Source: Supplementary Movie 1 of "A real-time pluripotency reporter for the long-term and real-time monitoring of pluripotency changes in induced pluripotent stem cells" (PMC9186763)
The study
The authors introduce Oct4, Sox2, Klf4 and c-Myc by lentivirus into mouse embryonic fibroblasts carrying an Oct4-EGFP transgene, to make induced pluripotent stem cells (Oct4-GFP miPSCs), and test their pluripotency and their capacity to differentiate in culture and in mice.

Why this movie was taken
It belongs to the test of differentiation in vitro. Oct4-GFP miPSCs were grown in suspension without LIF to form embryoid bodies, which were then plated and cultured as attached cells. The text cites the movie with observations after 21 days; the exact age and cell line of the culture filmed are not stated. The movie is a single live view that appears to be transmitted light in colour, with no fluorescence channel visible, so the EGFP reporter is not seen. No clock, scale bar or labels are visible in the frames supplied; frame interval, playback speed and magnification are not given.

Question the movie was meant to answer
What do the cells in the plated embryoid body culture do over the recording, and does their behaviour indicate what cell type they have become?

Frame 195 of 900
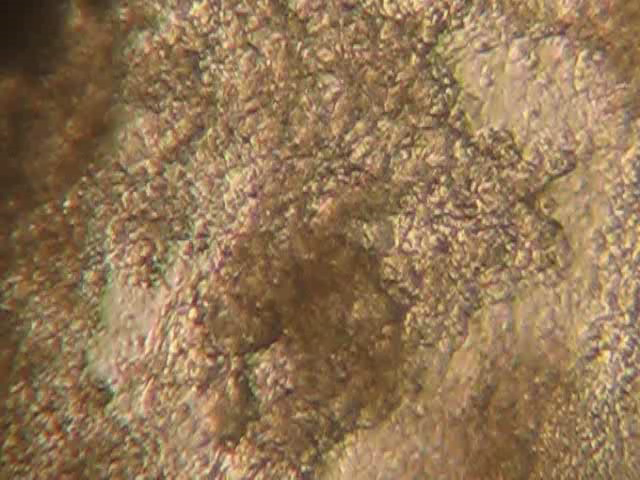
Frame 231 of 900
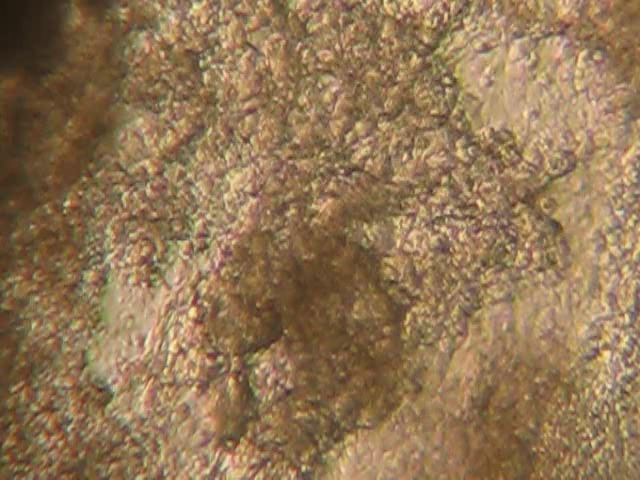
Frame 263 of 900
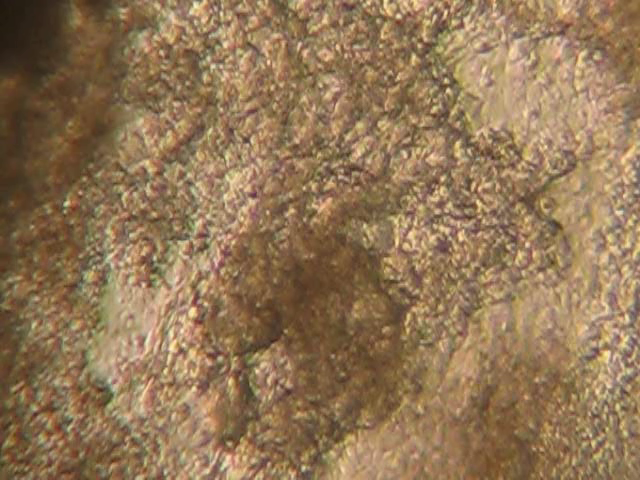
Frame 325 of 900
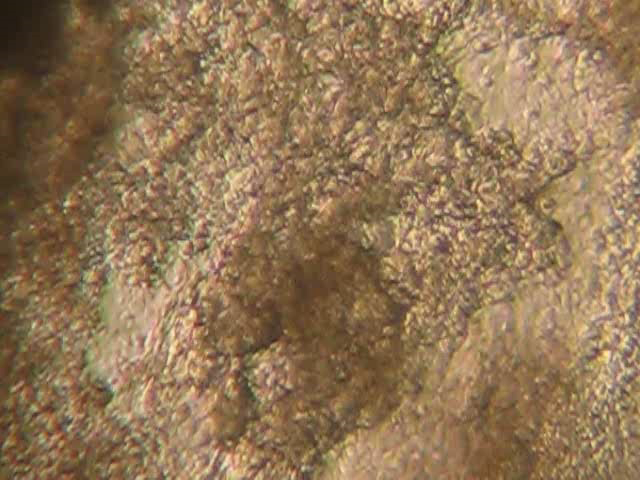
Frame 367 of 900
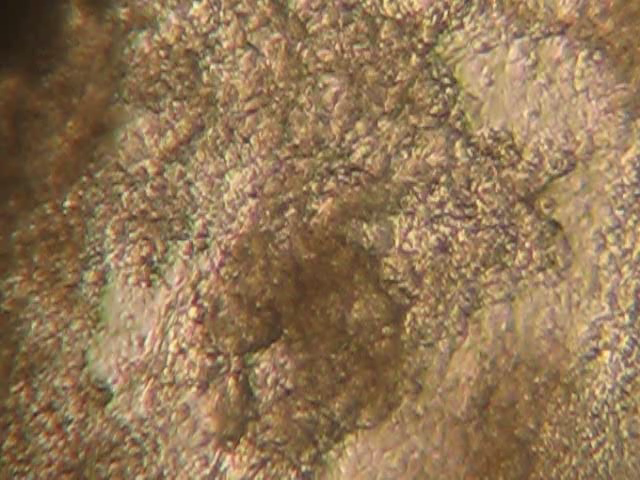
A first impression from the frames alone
One pause of about 1.74 cycles with immediate return to the old rate: possibly a concealed pacemaker discharge near frames 267-271. Seen: the kymograph has 17 evenly spaced beats and one gap, between about 234 and 321; frames 257, 263, 283 and 308 show the resting arrangement. The gap is about 87 frames, neither one cycle (about 50) nor two (about 100), and the next intervals are again about 50 and 51 with no gradual warm-up. Established: simple exit block leaves the clock running, so the gap should be close to two full cycles; an unpropagated early discharge that resets a pacemaker gives a gap of a shortened cycle plus a normal one. Inference: 87 is about 37 + 50, so a discharge too weak or local to recruit the sheet could have reset the pacemaker near 267-271. A transient delay of depolarisation is an equally simple alternative. Only one such event exists.

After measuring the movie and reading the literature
A beating sheet skips once and restarts early
In one movie, a sheet of stem-cell-derived cells that behaves like heart muscle paused once in 16 intervals, for about 1.7 cycles; the pause appears real and shifted the later rhythm, but no hidden twitch that would explain it was found, while a second beating patch at the edge of the picture kept its own time.

No test here can show a mechanism: there is one pause, one movie, and no voltage or calcium. What can be settled is whether the pause is real and whether the movie supports a hidden discharge.

The main sheet beats 17 times. Fifteen of its 16 intervals are 49.7 +/- 1.2 frames and one is 86.8, between 231.2 and 317.9, or 1.74 cycles. The first reader's numbers are right. The gap misses two cycles by 12.7 frames, and later beats stay on the shifted clock. Beats before and after agree in amplitude, width, direction and order of activation, from the upper sheet towards the mound. The usual region therefore seems to have restarted the rhythm.

The reader missed a second rhythm. The left edge twitches on its own 43.6-frame cycle, with 20 timed onsets that drift through the main cycle. It runs through the gap at 43.3, 45.8 and 41.1 frames, so some 13 lost frames are unlikely; a cut of about a whole left cycle cannot be excluded, and a faint green step at 235-243 is unexplained. Its timing alone does not explain the pause: it fired 20 frames into the pause cycle but also 20 and 19 frames into two normal cycles.

The proposed discharge near 268 has no clear support. No block window at 260-280 (0 of 10) exceeds the ordinary 95th percentile. The domain mean at 265-267, however, is higher than 95% of ordinary windows, though not above their maximum; it comes 10-14 frames after a left twitch and is probably its relaxation. Later in the gap 2 of 25 windows, at 291 and 303, exceed the ordinary block maximum; 303 falls in a left twitch, 291 is one unexplained block. The search finds a one-block twitch of 40% of beat amplitude in 92% of blocks, but one of 10% in only 10%, so a tiny focus remains possible. The timing argument is also weaker than stated: a single slow depolarisation gives any pause length, and type I exit block gives a pause below two cycles, though no interval shortening is seen.

The plainest reading, still an inference, is one delayed or failed pacemaker discharge. The nearest known result is an isolated pause in a murine cardiomyocyte culture; resetting by imposed stimuli is known in human iPSC spheroids. The source paper reports only beating, with one still and no rhythm analysis. That the cells are cardiac is itself inferred from their behaviour; no cardiac marker primers are listed. Real, but ordinary.

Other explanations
(1) Concealed discharge near 268 resetting the pacemaker (first reader). For: gap below two cycles; 317.9 minus one cycle is 268; a raised domain mean at 265-267 (0.035-0.036, above the ordinary 95th percentile). Against: that rise is below the ordinary maximum, is stronger on the left side of the sheet, shrinks in the strongly moving blocks at 267 (0.017 against a 95th percentile of 0.021 at the second window), and follows the left patch's twitch by 10-14 frames; similar values followed another left twitch by 8-10 frames at 647-649, though also once at 117, 32 frames after one. No block window at 260-280 (0 of 10) exceeds the ordinary 95th percentile. Sensitivity: a one-block twitch is found in 92% of blocks at 40% of beat amplitude, 54% at 20%, 10% at 10%. A small or motionless focus is not excluded. About 15%.
(2) Left patch inhibited or reset the sheet. For: it fired 20.0 frames into the pause cycle, where weak input can prolong a cycle. Against: it fired at +20.1 and +19.1 in 2 cycles with normal 50.4-frame intervals, and 0 of 15 ordinary intervals is long although it scanned many phases. About 6%.
(3) Type I (Wenckebach) exit block, which gives a pause below two cycles without a reset. Against: no shortening over 4 intervals before, no second block in 11 after. About 7%.
(4) Escape beat from another focus. Against: usual activation order. About 4%.
(5) Simple exit block, undisturbed clock. Against: 12.7-frame deficit. About 3%.
(6) Lost or spliced frames. Against: left-patch clock. For: unexplained green step at 235-243; a whole left cycle could be missing. About 6%. Unassigned about 1%.

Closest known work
Nearest: PMC9541716 (opened, passages): murine cardiomyocyte cultures on electrode arrays; an illustrative recording has irregular intervals and an isolated 6.07 s pause. Same: isolated pause in spontaneously beating mouse cultures. Differs: irregular background, electrical recording, primary cells. Left as new: only this single pause, in a regular mouse iPSC-derived sheet, with a shifted clock, beside an unsynchronised patch.
PMC12900431 (opened, passages): phase resetting of human iPSC cardiomyocyte spheroids by light, early stimuli prolonging and late ones shortening the cycle, applied to parasystole. Differs: imposed stimuli.
PMC12905712 (opened, passages): sinoatrial Wenckebach, a noncompensatory pause without need of a reset; its progressive shortening is absent here.
PMC11099791 (opened, passages): dog exit block with pauses near whole multiples; not so here.
PMC4337365 (opened, passages): review of pacemaker-cell causes of pauses and exit block.
PMC8178324 (opened, passages): clusters with own rhythms that synchronise on contact.
PMC8920264 (opened, passages): pacemaker relocation in stem-cell cultures; none seen at this pause.
PMC6773847 (opened, passages): beat rate variability; nothing found on pauses.
PMC6042741 (opened, passages): calcium handling and automaticity in mouse ESC-derived cells; no such pause in the passages read.

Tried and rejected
Matched-filter search for small copies of a beat: first version crashed for want of control windows, rerun with a shorter window and injected twitches. Template-free transient search: the largest event in the gap, 297-305, proved to be one of 20 regular twitches of the left patch. Test of the raised domain mean at 265-267 against the left-patch phase: within the ordinary maximum and compatible with left-patch relaxation, but not proved to be that. One block on the mound edge (row 10, column 11) gives 0.21 of a beat at 291, above the ordinary maximum; it is one block, its neighbouring windows swing between -0.15 and +0.21, it comes 23 frames after the predicted time and follows no left event; left unexplained. The high value at 303 lies in block (3,3) during a left twitch. Simulated deletions against frame differences: only 5 control windows, weak. Shifted starting region in the post-pause beat: not found. Resting position before the post-pause beat is the lowest of all (-0.014) and rises slightly; with a longer rest this is expected, and it was not tested further.

